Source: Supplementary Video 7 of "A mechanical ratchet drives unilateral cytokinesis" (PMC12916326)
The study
The authors use living zebrafish embryos to study how very large, yolk-anchored cells divide with a contractile actin band that has loose ends and does not form a closed ring. They perturb the band and the microtubules and measure cytoplasm mechanics.

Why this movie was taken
It is one of the drug perturbations of microtubules. Embryos at the one-cell stage were treated with taxol, which stabilises microtubules, and imaged live. After a title card, the movie appears to contain at least two sequences, probably at different taxol concentrations; the last is labelled 0.07 µg/ml, and the dose of the first is not readable here. Three panels: left, actin (utrophin-mCherry); middle, microtubules (EGFP-DCX); right, merge with actin in orange and microtubules in grey. Each image is a z-projection, with a drawing indicating a view from the top. The clock is in minutes and appears to run separately for each sequence; the last frame reads 52.5 min. Scale bar 100 µm.

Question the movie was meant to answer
What happens to the microtubule network, the actin and cell division when microtubules are stabilised with taxol, and does this depend on dose?

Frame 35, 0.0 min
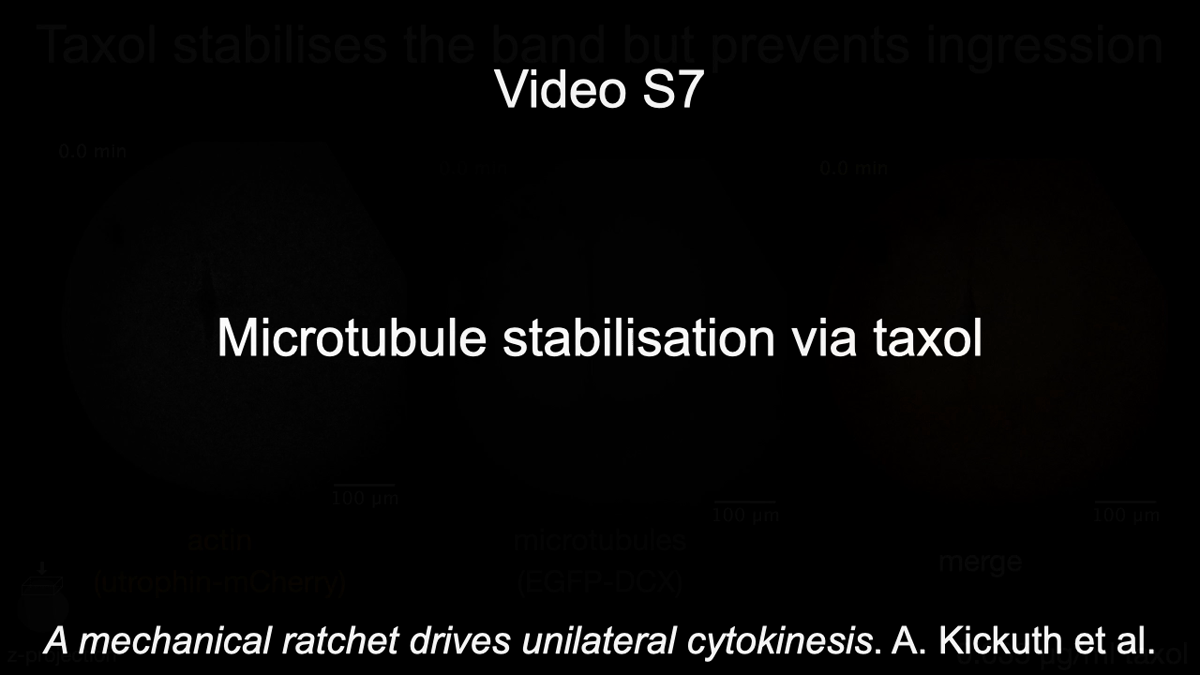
The system is the zebrafish embryo's first cell, a broad disc of cytoplasm sitting on a huge yolk. The yolk stops a contractile ring from closing around the cell, so in normal embryos an actomyosin band with free ends forms across the top surface and the furrow cuts down towards the yolk. Microtubules probably contribute in two ways. Asters growing from the spindle poles position the band by delivering signals that activate RhoA at the cortex, and their dense arrays stiffen the cytoplasm, which could anchor a band that has no closed loop to pull against. As asters regrow in interphase and disassemble on mitotic entry, that support should rise and fall with the cell cycle.

Taxol suppresses microtubule disassembly, so it tests whether a persistent network holds the band in place, and whether the furrow needs the network to soften before it can ingress. Utrophin-mCherry reports F-actin and EGFP-DCX reports microtubules.

The embryo is only just showing through the title card, as a faint rounded blastodisc seen from above with a thin dark line near its middle. That line could be an early furrow, but neither band nor asters can be judged yet. The heading fading in, that taxol stabilises the band but prevents ingression, is the authors' conclusion, still to be tested against the frames.

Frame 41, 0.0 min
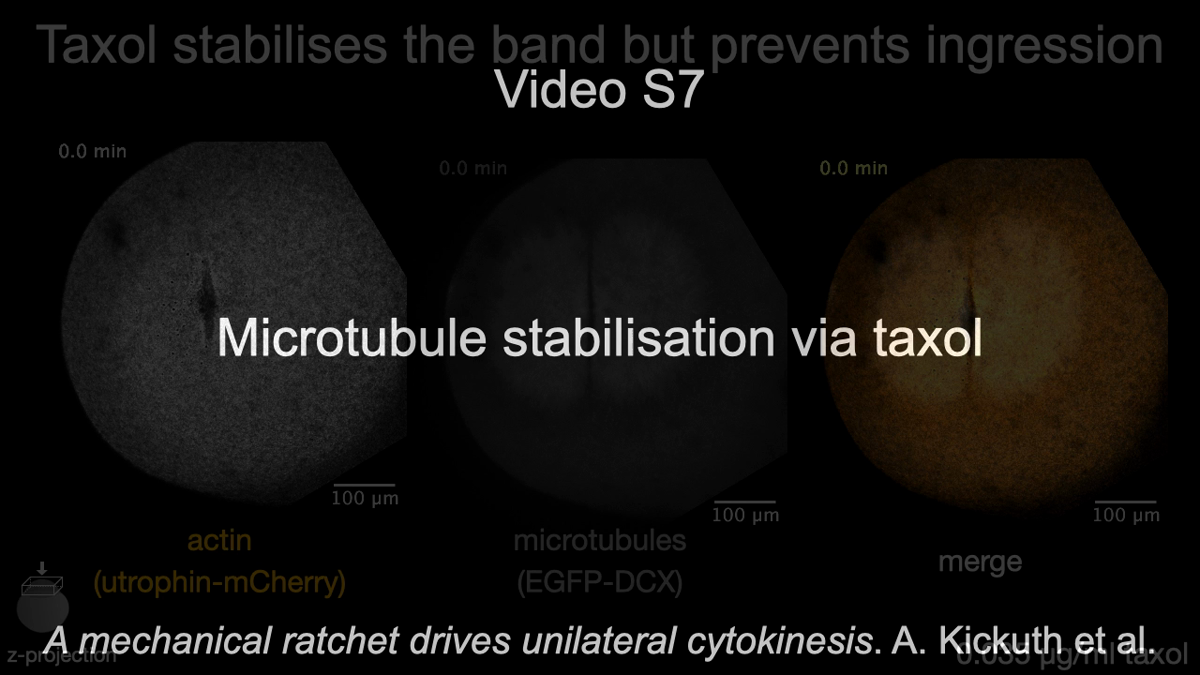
No biological time has passed, but the fade-in now shows the cell's starting state: the spindle has evidently already separated, and two large asters fill much of the blastodisc. EGFP-DCX marks two broad microtubule-rich domains facing each other across a narrow microtubule-poor line. In frog eggs and egg extracts, such a line forms where opposing asters meet: the chromosomal passenger complex, which contains Aurora B, blocks microtubules from interpenetrating and also disassembles F-actin locally (PMC7759381). This embryo's asters therefore probably still space themselves normally, despite the drug.

The thin dark line I suggested could be an early furrow is, at least in part, this aster boundary. Utrophin-mCherry shows a shorter dark wedge along the same plane, either cortical actin being cleared where the band will form or a shallow dip in the surface. No bright actin band is visible yet, so recruitment may be just starting or still too dim to see. The dose label, only partly legible, seems to read 0.035 µg/ml, half the later dose.

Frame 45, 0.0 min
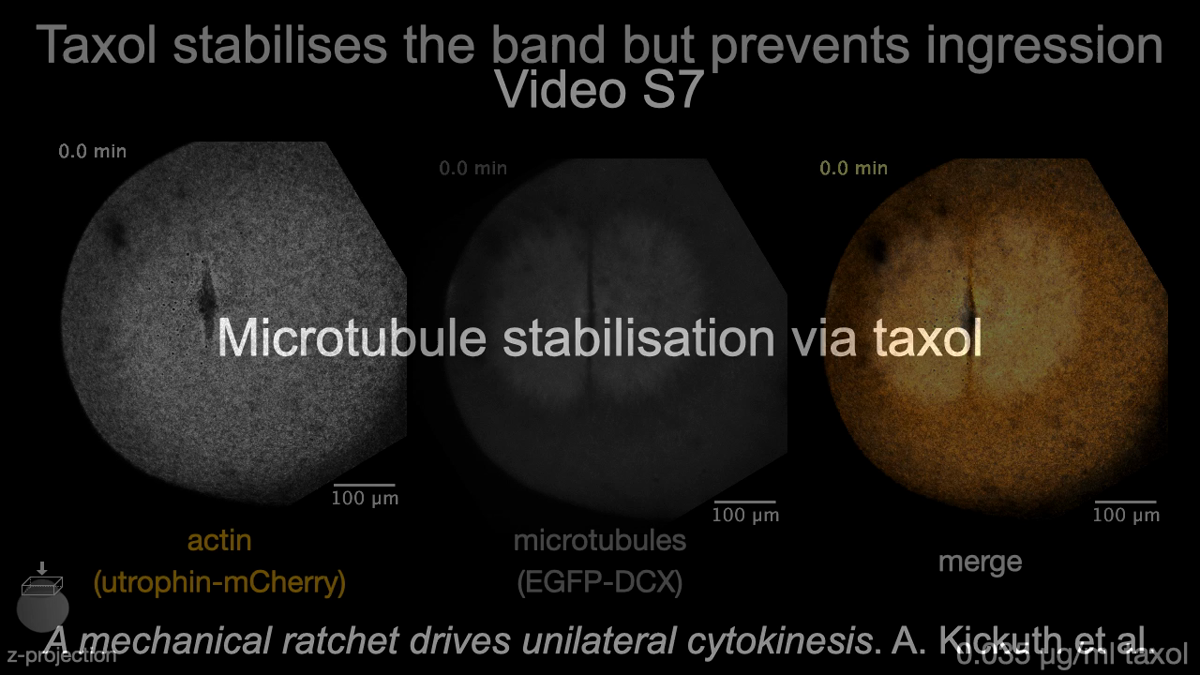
The embryo has not advanced: the clock still reads 0.0 min, and the brightening is the fade-in, not actin or microtubule assembly. The clearer view does correct one point. The asters do not fill the blastodisc, because EGFP-DCX drops at a soft, rounded front well short of the cell edge, leaving a wide microtubule-poor margin. The asters have therefore met at the midplane before reaching the periphery, and whether they keep growing outward under taxol is now something to watch.

Utrophin-mCherry shows speckled actin across the surface but still no distinct band. The midplane wedge is dark for actin and coincides with the widest part of the microtubule-poor line, as expected if the aster boundary signals to the cortex above it to clear actin; a local surface dip could look the same in one projection. The dose is now readable as 0.035 µg/ml.

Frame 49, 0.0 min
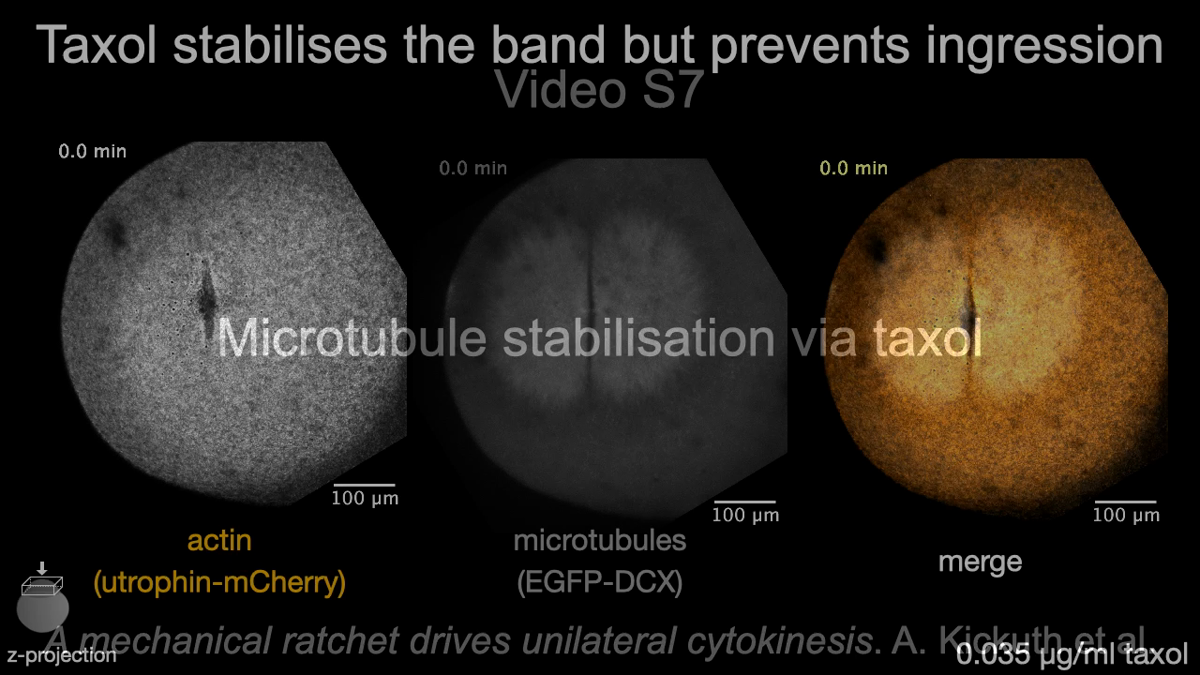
The embryo is still at its starting state: the clock reads 0.0 min, and the asters, midplane line and wedge keep the same shape and position as the title card clears. Nothing yet bears on whether taxol holds the band or blocks ingression.

The clearer merge does separate two parts of the midplane. Along most of the line, EGFP-DCX drops while utrophin-mCherry stays close to its level elsewhere, so the cortex there is continuous and only microtubules are depleted, as expected where opposing asters stop each other. In the wedge, utrophin-mCherry is lost too, which fits the surface dipping out of the projected depth, or a local gap in cortical actin. The aster front also looks finely fringed, probably from microtubules or bundles radiating outward. If the dip is an early furrow, its deepening or relaxation will be the first real test of ingression.

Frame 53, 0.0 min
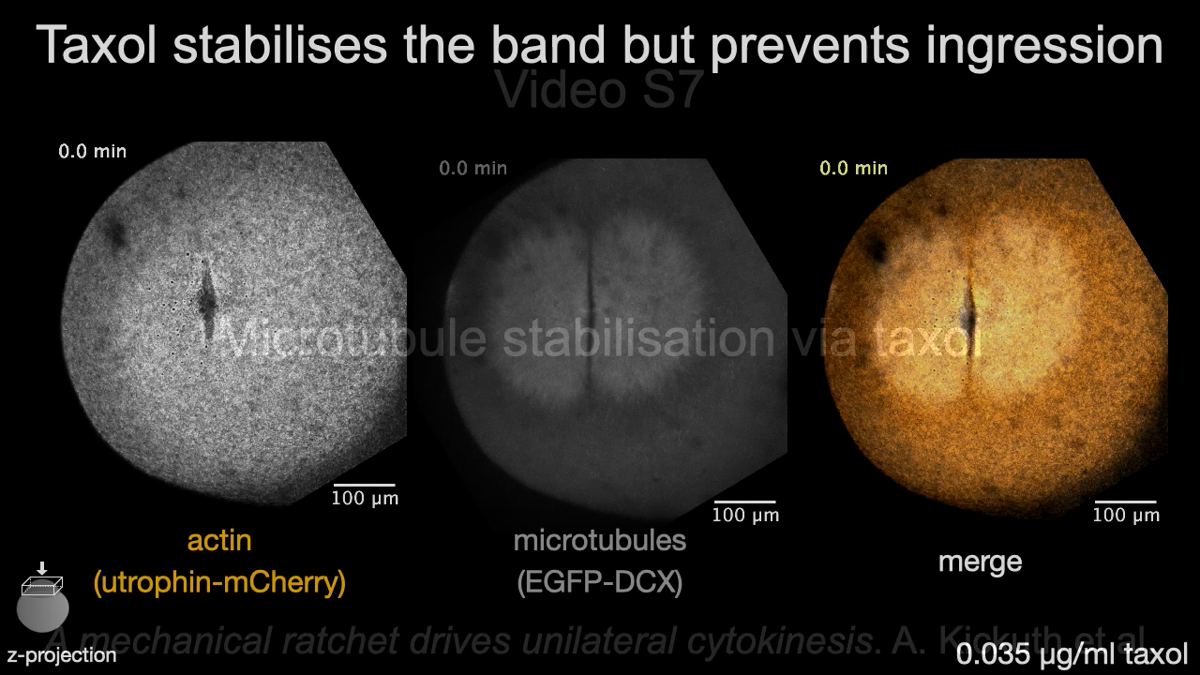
The embryo is still at its starting state: the clock reads 0.0 min and the brightening is the title fade, so neither band stability nor ingression has been tested yet.

The clearer merge does refine the reading of the midplane wedge. The patch that lacks utrophin-mCherry is wider than the microtubule-poor line, and on one flank EGFP-DCX persists where actin is missing. The aster therefore appears to reach beneath an actin-poor stretch of surface. If the surface had simply dropped out of the imaged depth, both signals should fade together, unless the projection still captures microtubules deeper in the cytoplasm. This slightly strengthens the alternative of a local gap or thinning in cortical actin, although a shallow dip remains possible. If it is a gap, actin should refill it as the band assembles; if it is an early furrow, it should lengthen along the midplane and deepen.

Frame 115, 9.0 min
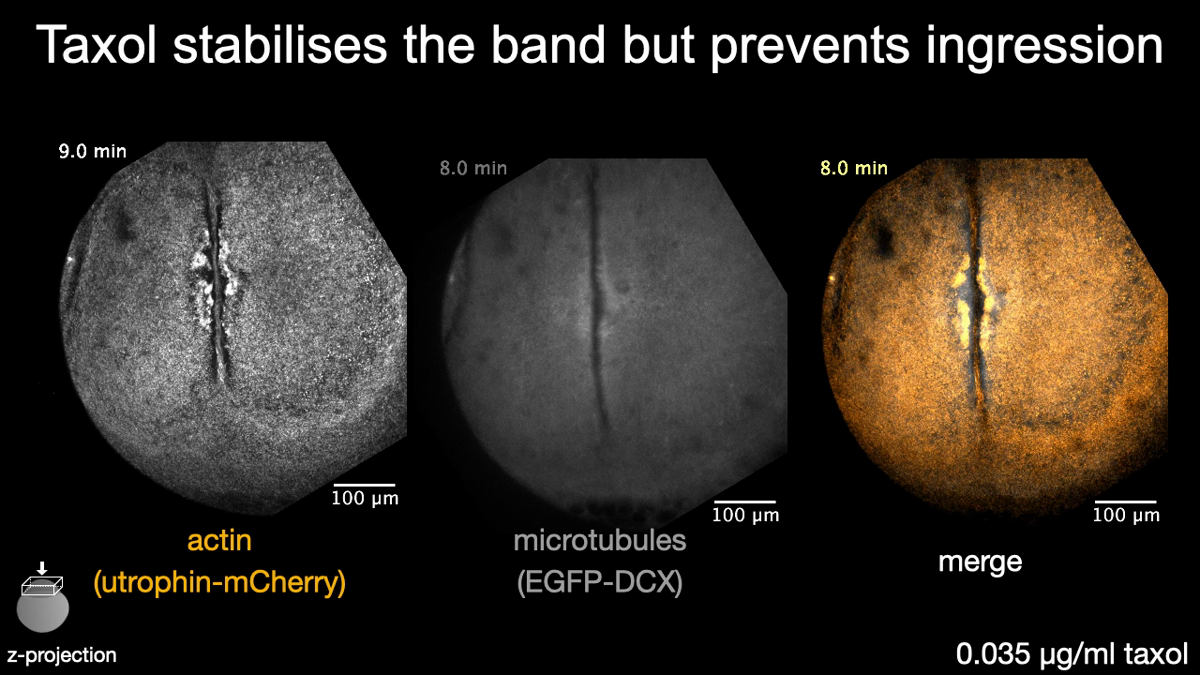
The asters finish growing outward while the cell builds its actin band, so 0.035 µg/ml taxol blocks neither step. The EGFP-DCX front moves out over the first few minutes and is no longer distinct by about 5 min, when signal spans most of the blastodisc; the microtubule-poor midplane lengthens with it. From about 1 min a fine microtubule mesh also brightens in the periphery ahead of the front, probably nucleated away from the centrosomes because taxol favours assembly.

Utrophin-mCherry first clears further along the midplane, then marks thin strands inside the cleared strip by about 2 min, which become one band roughly 10 µm wide. The band extends both ways from the middle, though one end advances little after 5 min. My earlier expectation that actin would refill the gap was too simple: the band forms within it, and actin-poor flanks remain. Untreated embryos of the same study clear actin beside the band too, so taxol need not be the cause; cortical flow into the band or local disassembly at the midzone could do it.

By 7 min, actin-rich patches flank the central furrow, resembling the pericleavage actin of normal zebrafish furrows. By 9 min the band is still a narrow ridge with slightly brighter edges between dark flanks; this top view cannot show whether it ingresses.

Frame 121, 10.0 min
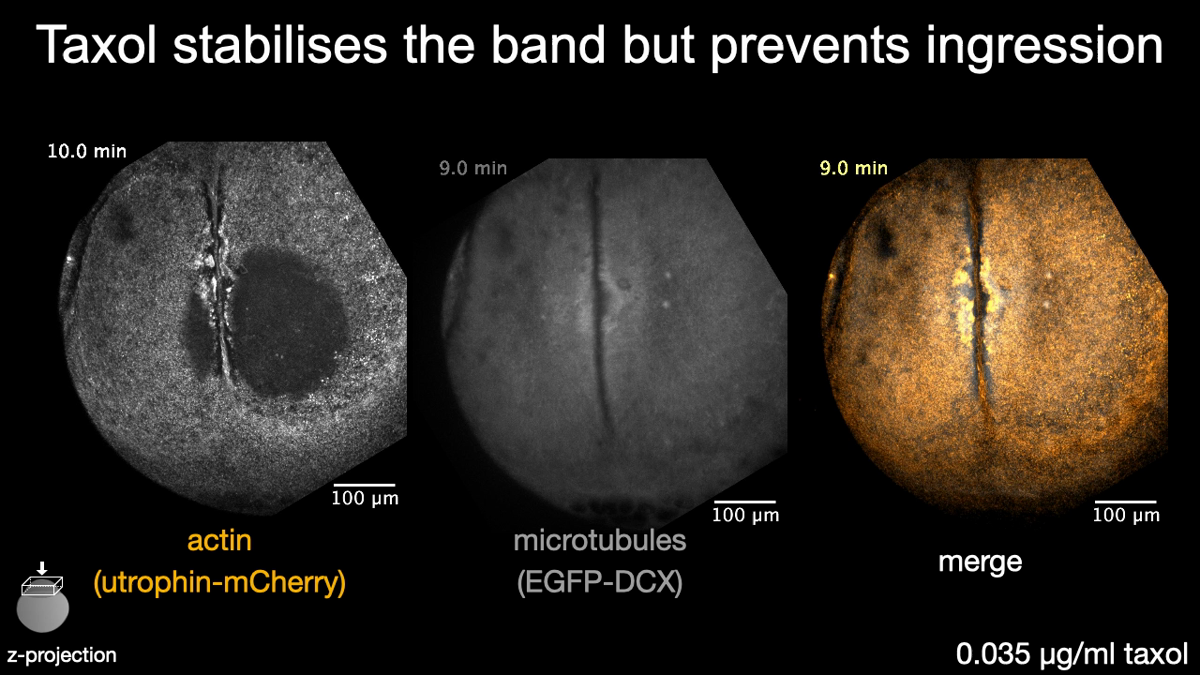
The cell keeps its actin band and, in the microtubule channel, shows signs of moving toward its next mitosis. Between 8 and 9 min, EGFP-DCX picks out paired bright dots on one side of the furrow, about 50 µm apart and lined up parallel to it, with fainter dots opposite. These are probably duplicated centrosomes: in zebrafish, the second spindles lie parallel to the first furrow.

By 10 min, utrophin-mCherry disappears abruptly from two smooth-edged patches flanking the furrow, while the band runs unbroken between them. The merge, still at 9 min, cannot yet show whether microtubules are lost there too. The sharp outlines suggest the dome of cytoplasm has risen above the imaged depth, rather than cortical actin disassembling. If so, the band lies lower than both shoulders, supporting a real groove but not deep ingression. The pericleavage patches are now thinner and more fragmented, and the band's visible end has barely advanced.

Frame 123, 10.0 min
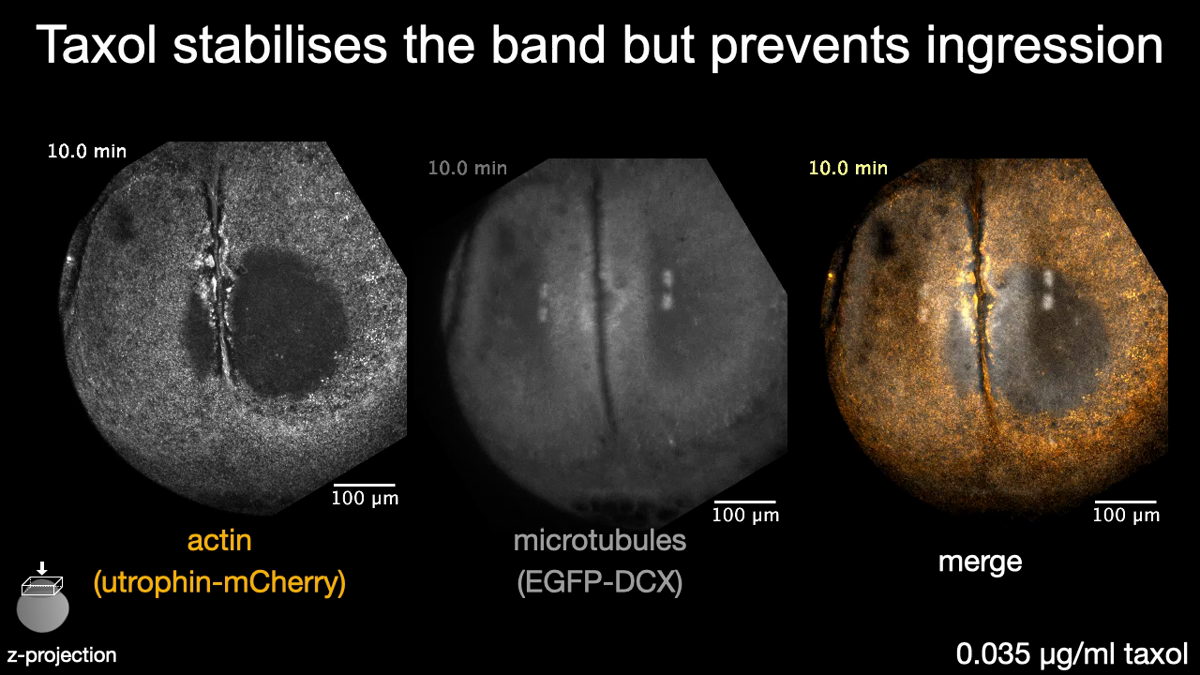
The cell now enters its second mitosis on both sides of the unfinished furrow, so 0.035 µg/ml taxol does not stop the nuclear cycle. In one minute the EGFP-DCX dots swell into paired, elongated bodies, with fainter ones opposite. Their axes stay parallel to the furrow, and their centres sit closer than the earlier dots, about 40 µm apart. They are probably the poles of forming spindles, gathering microtubules around the centrosomes, with the chromosomes in the unlabelled gap.

EGFP-DCX drops on the outer side of each pair but stays higher beside the furrow, as expected if mitotic disassembly of the interphase asters is under way yet uneven. An untreated embryo of the same study also keeps microtubules beside its furrow on entering this mitosis, so the strip need not reflect taxol.

The merge answers the earlier question: EGFP-DCX persists inside the actin-poor patches, and its dark zones do not follow their edges. This fits the cortex lying above the imaged depth, with deeper microtubules still captured. The band remains intact, without clear evidence of deep ingression.

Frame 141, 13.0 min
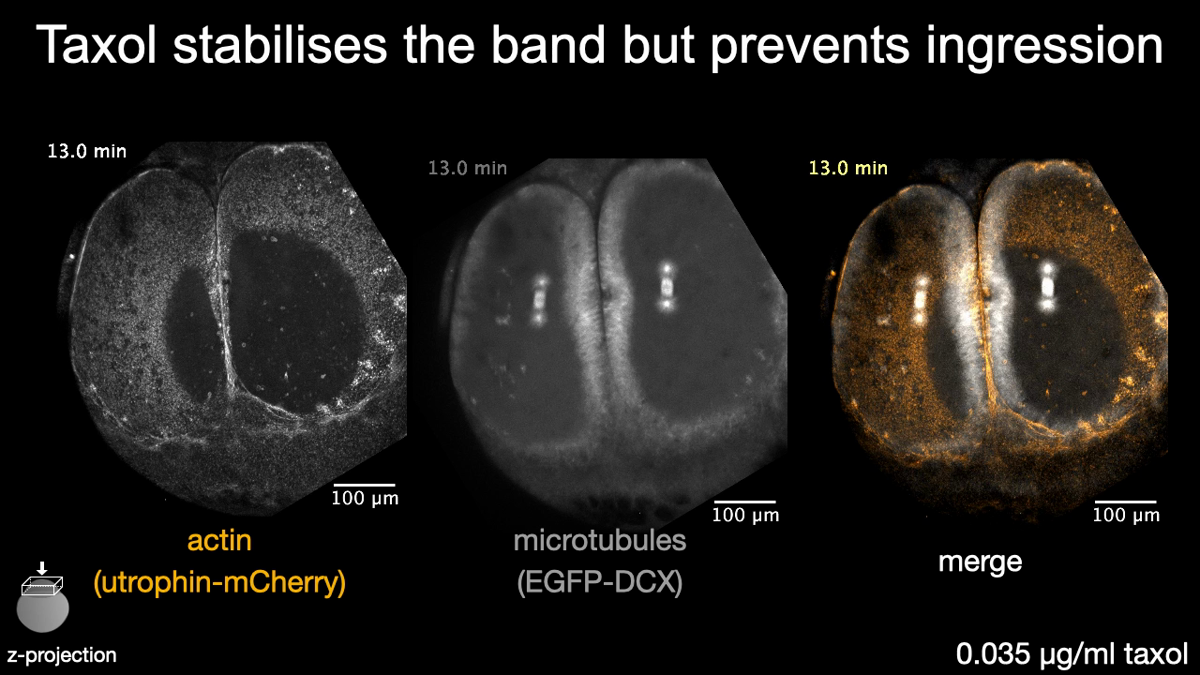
Both halves of the cell build their second spindles as mitotic clearing of the interphase asters spreads, but microtubules persist along the furrow. By 11 min EGFP-DCX starts to fill the space between the paired spindle poles, and by 13 min the middle is as bright as the ends or brighter.

EGFP-DCX falls through most of each half but brightens in a strip flanking the furrow, from about 1.2 times the bulk level at 9 min to about twice it at 13 min, with a weaker rim at the periphery. An untreated embryo of the same study gains a similar strip in this mitosis, so it is probably the normal furrow array; whether taxol makes it denser or longer-lived is still open. Small irregular microtubule clusters also appear away from the spindles from about 11 min.

The pericleavage actin patches disappear, and the actin draws into a thin continuous band whose end now joins fibres curving along one blastomere's margin. The two halves round into lobes with a notch between them, and the dark line between them narrows. This looks like real cleavage at the surface, so any block to ingression must lie deeper or come later.

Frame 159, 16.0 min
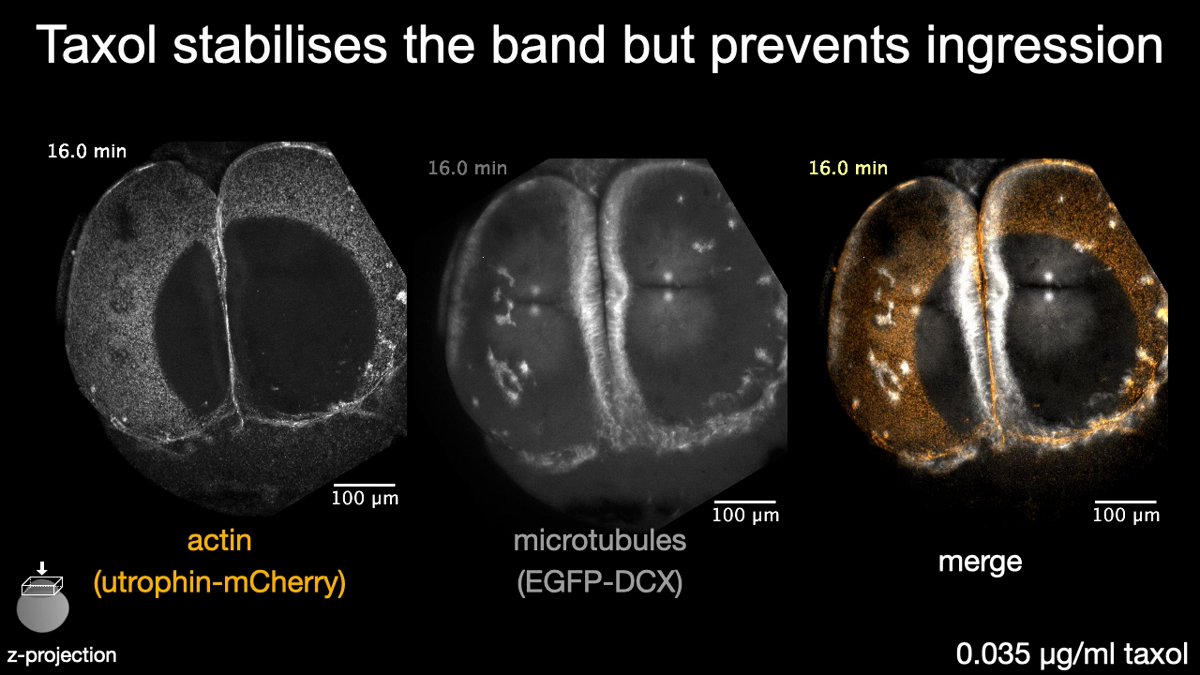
Both halves of the cell pass from metaphase into anaphase or later and regrow asters, so this taxol dose does not stop mitotic exit. At 14 min the spindle poles become fuzzy. By 15 min each central spindle has given way to two bright dots, which move from about 20 to 30 µm apart by 16 min in the clearer half. They start closer together than the former poles, so they are probably half-spindle remnants. Broad asters spread around them, separated by a lengthening microtubule-poor line perpendicular to the first furrow. This marks the likely second division plane, though no actin band lies along it yet.

The furrow-flanking microtubules persist and brighten through this mitosis, combed towards a band that stays continuous, consistent with anchoring. Irregular EGFP-DCX clusters grow away from the spindles, and the far margin becomes ragged with microtubules, probably because taxol promotes nucleation and bundling outside centrosomes. Actin-poor patches enlarge, fitting continued doming, but ingression depth remains unresolved.

